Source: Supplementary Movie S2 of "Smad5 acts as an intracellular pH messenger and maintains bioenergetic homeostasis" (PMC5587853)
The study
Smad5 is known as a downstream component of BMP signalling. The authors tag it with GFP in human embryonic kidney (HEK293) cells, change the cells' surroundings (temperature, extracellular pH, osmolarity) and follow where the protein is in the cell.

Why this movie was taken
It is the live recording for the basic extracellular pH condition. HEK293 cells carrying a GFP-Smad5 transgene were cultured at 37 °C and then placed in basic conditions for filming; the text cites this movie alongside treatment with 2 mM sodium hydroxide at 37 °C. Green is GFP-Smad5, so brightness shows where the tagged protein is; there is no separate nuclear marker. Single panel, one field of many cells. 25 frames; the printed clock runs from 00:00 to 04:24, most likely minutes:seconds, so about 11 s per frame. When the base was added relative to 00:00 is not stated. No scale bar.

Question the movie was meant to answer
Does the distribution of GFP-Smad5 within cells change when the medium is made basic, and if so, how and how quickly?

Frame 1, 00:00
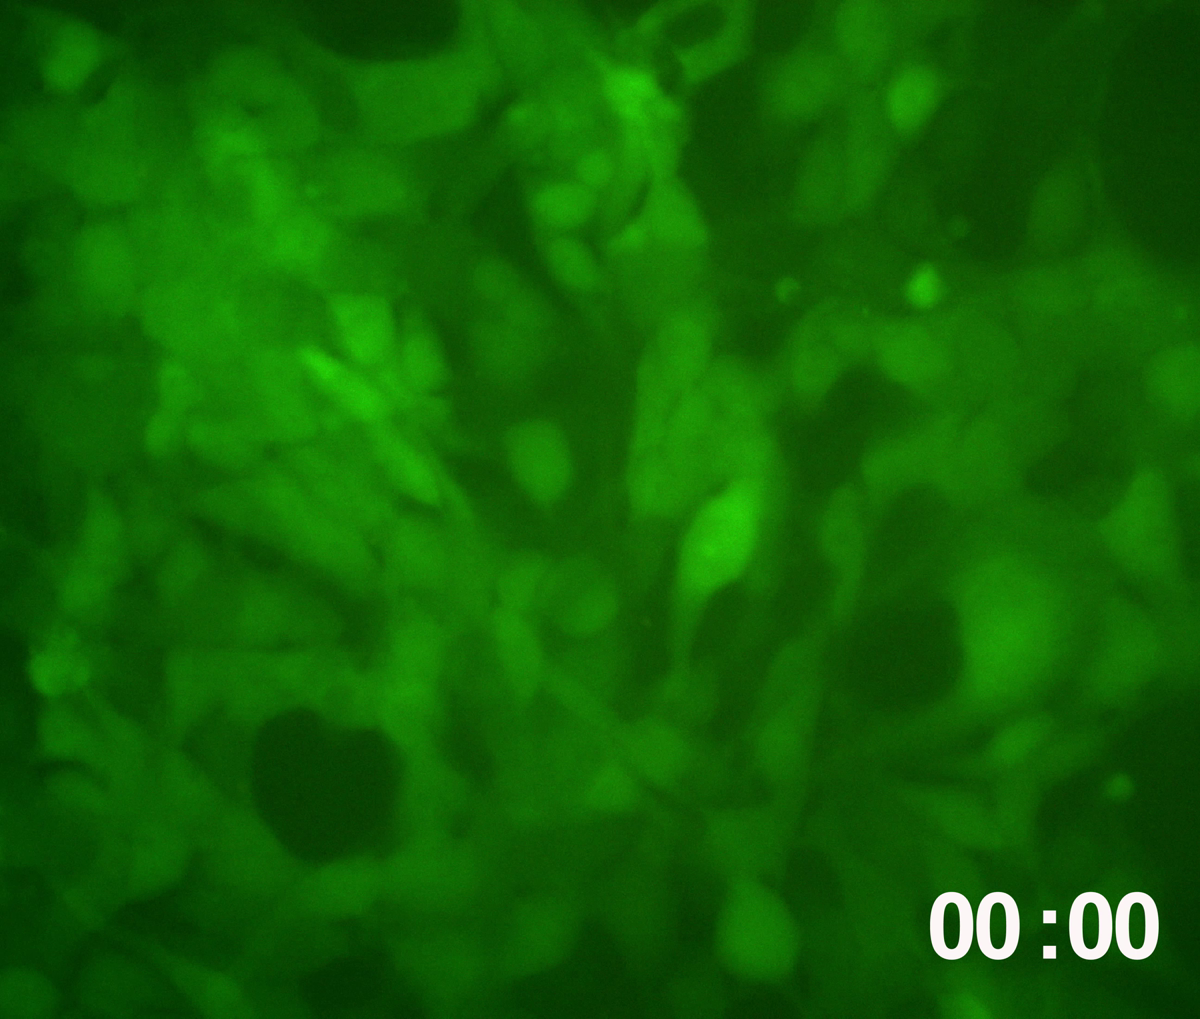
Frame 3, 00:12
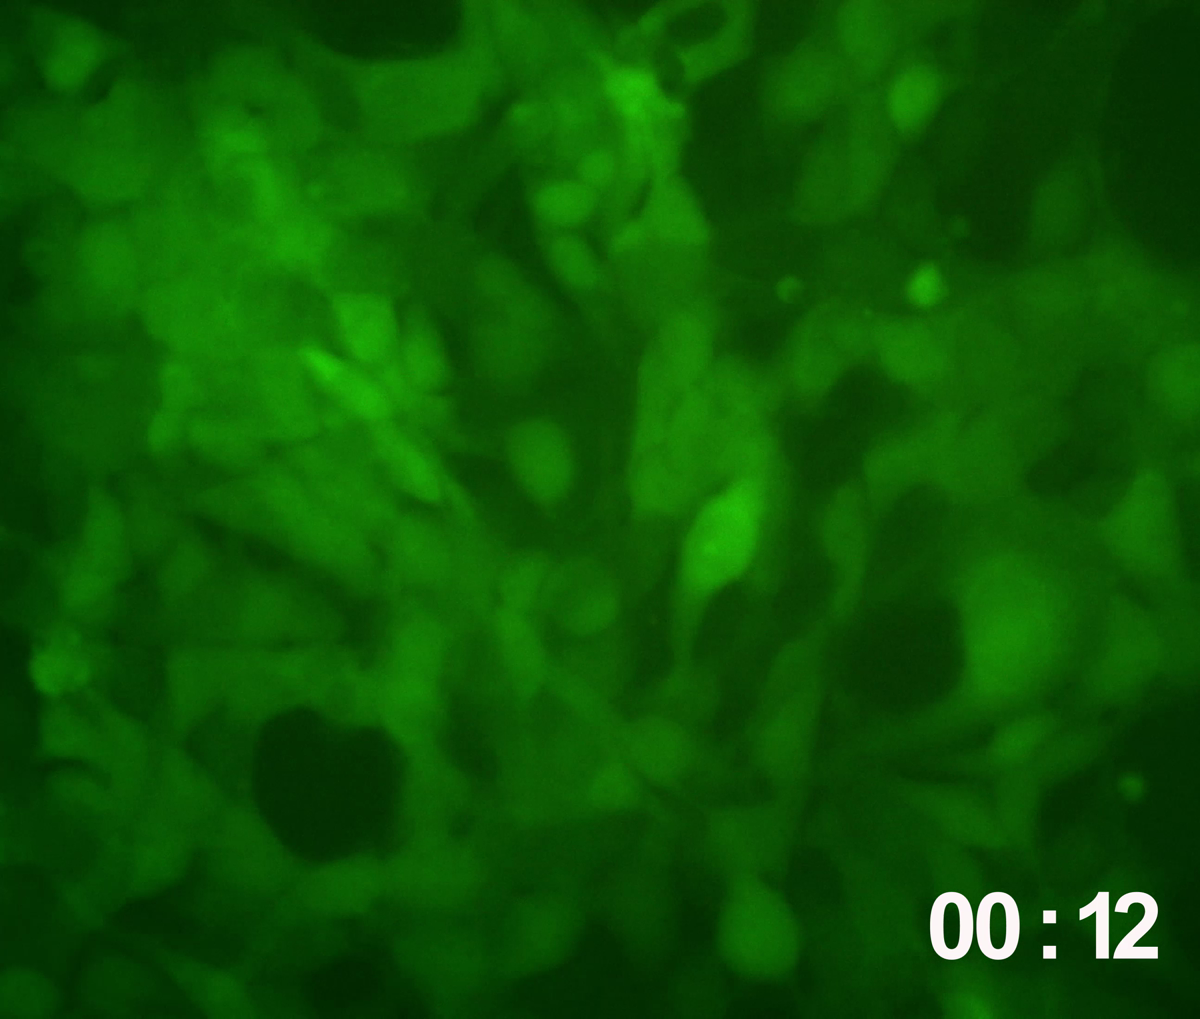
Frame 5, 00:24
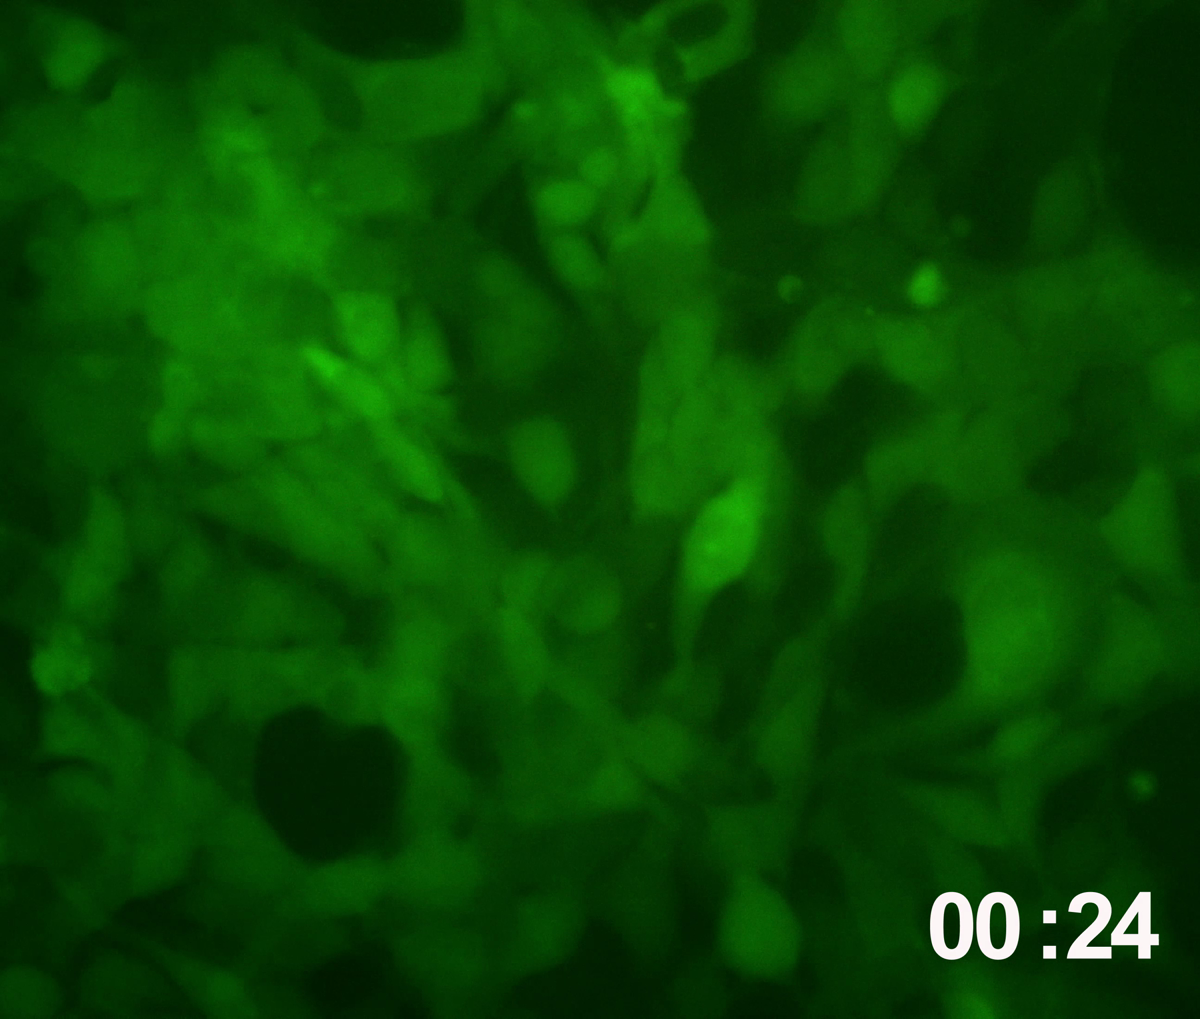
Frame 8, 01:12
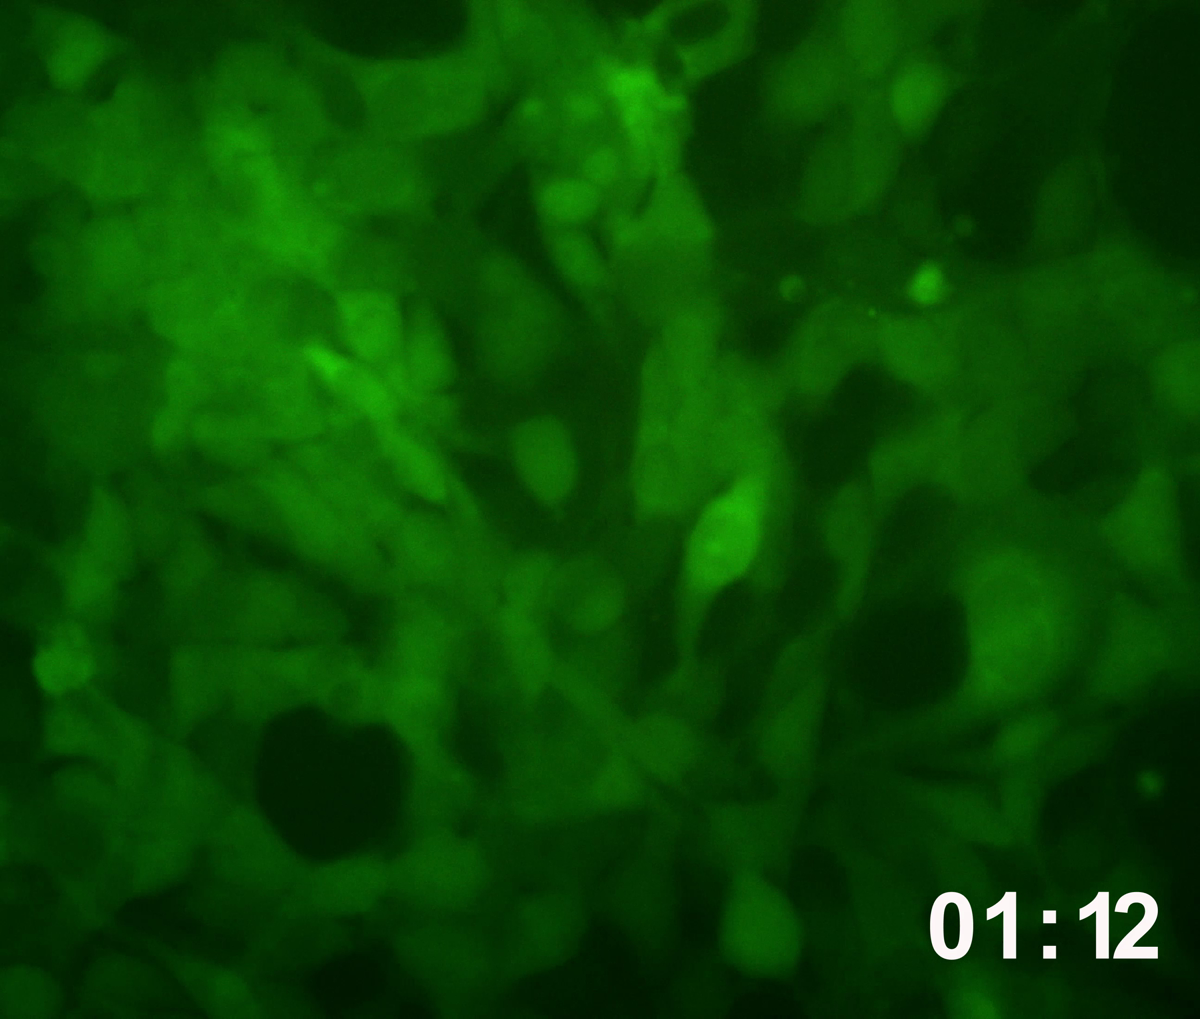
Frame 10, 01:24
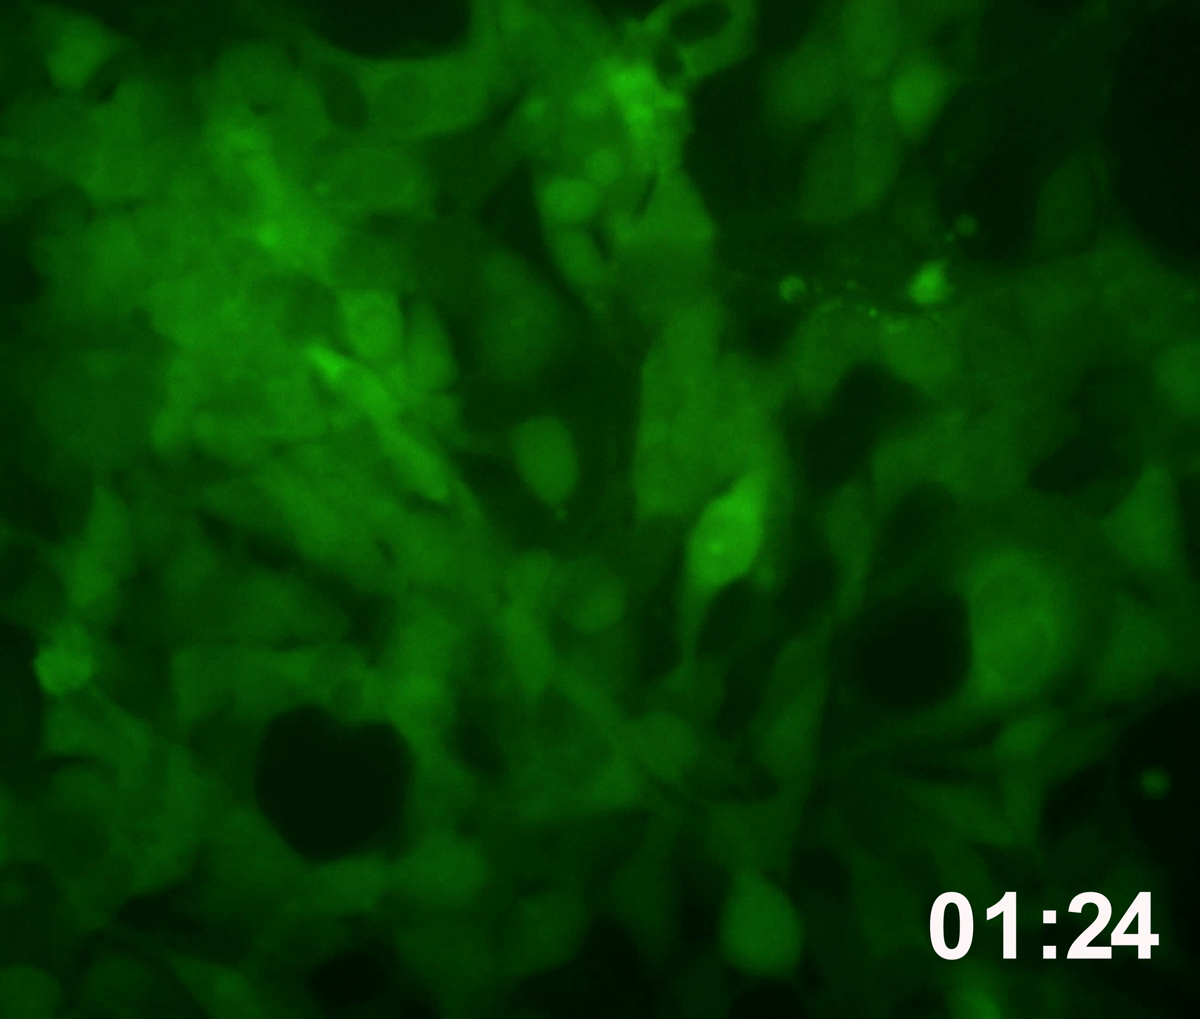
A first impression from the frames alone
GFP-Smad5 reverses from a mild nuclear excess to a clear nuclear deficit, with no plateau by the last frame. Seen: in the same cells, nuclear regions go from slightly brighter than the nearby cytoplasm to clearly dimmer, and contrast is still growing in the last frames although debris sharpness stopped improving around frame 13. Known: ligand-driven BMP signalling moves Smads the other way, into the nucleus. Inference: a non-ligand cue is shifting import, export or nuclear retention, and the recording ends before a new steady state. The sign reversal is harder to explain by focus than a simple gain in contrast, although a thick cell centre seen in blurred focus can mimic an early nuclear excess.

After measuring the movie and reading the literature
Base pushes Smad5 out of the nucleus
In basic medium, tagged Smad5 became scarcer in the nucleus than in the nearby cytoplasm in 15 of 16 cells measured and was still slowly falling when the film ended; the source paper already reports this shift, and the film's printed clock does not appear to show real time.

Smad5 normally sits in both nucleus and cytoplasm. The first reader saw the balance flip in basic medium, with no plateau, and inferred a cue other than BMP ligand.

What cannot be tested here comes first. There is no mock addition, GFP-only or confocal recording in base, so cause and mechanism rest on the paper, not on this movie. An automatic blob measure also found no net change in this field (46 of 90 dark blobs fall), although it does not separate nuclei from gaps and whole cells.

What is seen: in hand-placed regions, the nuclear/cytoplasmic ratio falls in 15 of 16 cells, with the median going from 1.02 to 0.80. The regions were chosen on the end frames, so I tested that bias. The same shapes at random places with the same end ratio fall by 0.035; the cells fall by 0.264, and 15 of 16 exceed their own null, 7 of 16 individually beyond 5%. 'Reverses' is true for only 7 of 16 cells; most others were already below 1 and became darker in the nucleus. The decline halves over the last six frames but stays negative in 14 of 15 cells, so there is no plateau, though 3 of 16 cells have turned slightly upward.

Focus is the serious rival. Debris sharpens until about frame 13, and three of the seven crossings come before frames 13-15. Yet 15 of 16 cells fall further afterwards and four cross then. Blur matched to the first frame does not restore its ratio, but that blur is two-dimensional. In the other movies the ratio falls in 9 of 10 cells in cold and 9 of 10 in hypertonic medium, and rises in 9 of 11 in acid.

The printed clock behaves like seconds and video frames, not minutes and seconds, so the rate is unknown.

The source paper reports the finding. It cites this movie for export in 2 mM NaOH, plots the ratio from about 1.5 to 0.4 between pH 7.0 and 7.62, shows endogenous Smad5 doing the same, and names intracellular pH, not BMP signalling, as the cue. Leptomycin B, GFP alone and recovery are shown for temperature; I did not find the first two in base. Later papers use Smad5 as a pH reporter.

The interpretation is supported and already published. Only an untimed, slowing curve is left over. Interest is low.

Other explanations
1. Focus change or sheet settling makes a thick bright centre turn into a ring (7% as main cause; probably contributes in frames 1-13). For: debris sharpens 0.30 to 0.54 by frame 13; 3 of the 7 crossings occur before frames 13-15; automatic blobs gain contrast to mid-movie then lose it, for both dark and bright blobs, as focus would give. Against: blur matching the frame-1 gap edge (about 2 px) leaves median N/C at 0.80; 15-20 px is needed to lift the large and spindle cells over 1; 15 of 16 cells fall further after frame 13 and 4 cross then. The blur test is two-dimensional and does not model z-defocus, so this rival is not closed.
2. Region selection on end frames (1%). For: it does bias. Against: matched nulls fall only 0.035-0.058 versus 0.264.
3. Bleaching, display scaling or background (2%). For: brightness and background drift. Against: raw and subtracted within-cell ratios both fall.
4. Reduced import or lost nuclear retention rather than faster export (2% as main driver; not separable here). Against: import persists in the cold (Fig. S4B) and permeabilised nuclei lose Smad5 faster at pH 7-8 (Fig. 2D-F).
5. Nuclear or cell volume change: GFP alone stays even in the cold (Fig. S1D), not shown for NaOH.

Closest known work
PMC5587853 (source paper, opened): nearest known; same cells, treatment, result and mechanism. Left as new: only a continuous curve for this movie, without a usable time base.
PMC12494554 (opened, passages): eGFP-Smad5 N/C as a cytosolic pH reporter in mice; states that raising pH leads to immediate nuclear export; differs in being in vivo.
PMC11585160 (opened, passages): review stating that Smad5 moves nucleus to cytoplasm under alkaline conditions; no new data. It cites Fang et al. 2024 on pancreatic beta cells, not opened.

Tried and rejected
Automatic blob/ring detection, all five movies. Picked on end or start frames: dominated by regression to the mean (main: end-dark blobs fall in 62 of 88, start-dark blobs in only 23 of 69). Picked mid-movie to avoid that: no net change in the main movie (dark 46 of 90 fall; bright 46 of 90 fall) or S1 dark (36 of 69); S3 falls in 56 of 77; acid and hypotonic strongly change. It does not detect the nuclear darkening plainly visible in the main movie, since blobs include gaps and whole cells, so its null is not decisive, but it is reported as counter-evidence.
Matched-placement null: supports the group result; 9 of 16 cells are not individually beyond 5%.
Synthetic blur: did not recreate the start at matching edge sharpness; strong blur can mimic crossing in a few cells.
Clock kinetics: rejected, the clock behaves as a playback timecode; the paper's 'within 2 min' can be neither supported nor contradicted.
S3 hand regions include unstable ratios over dim cytoplasm (start 1.6-2.7), so only direction is used.

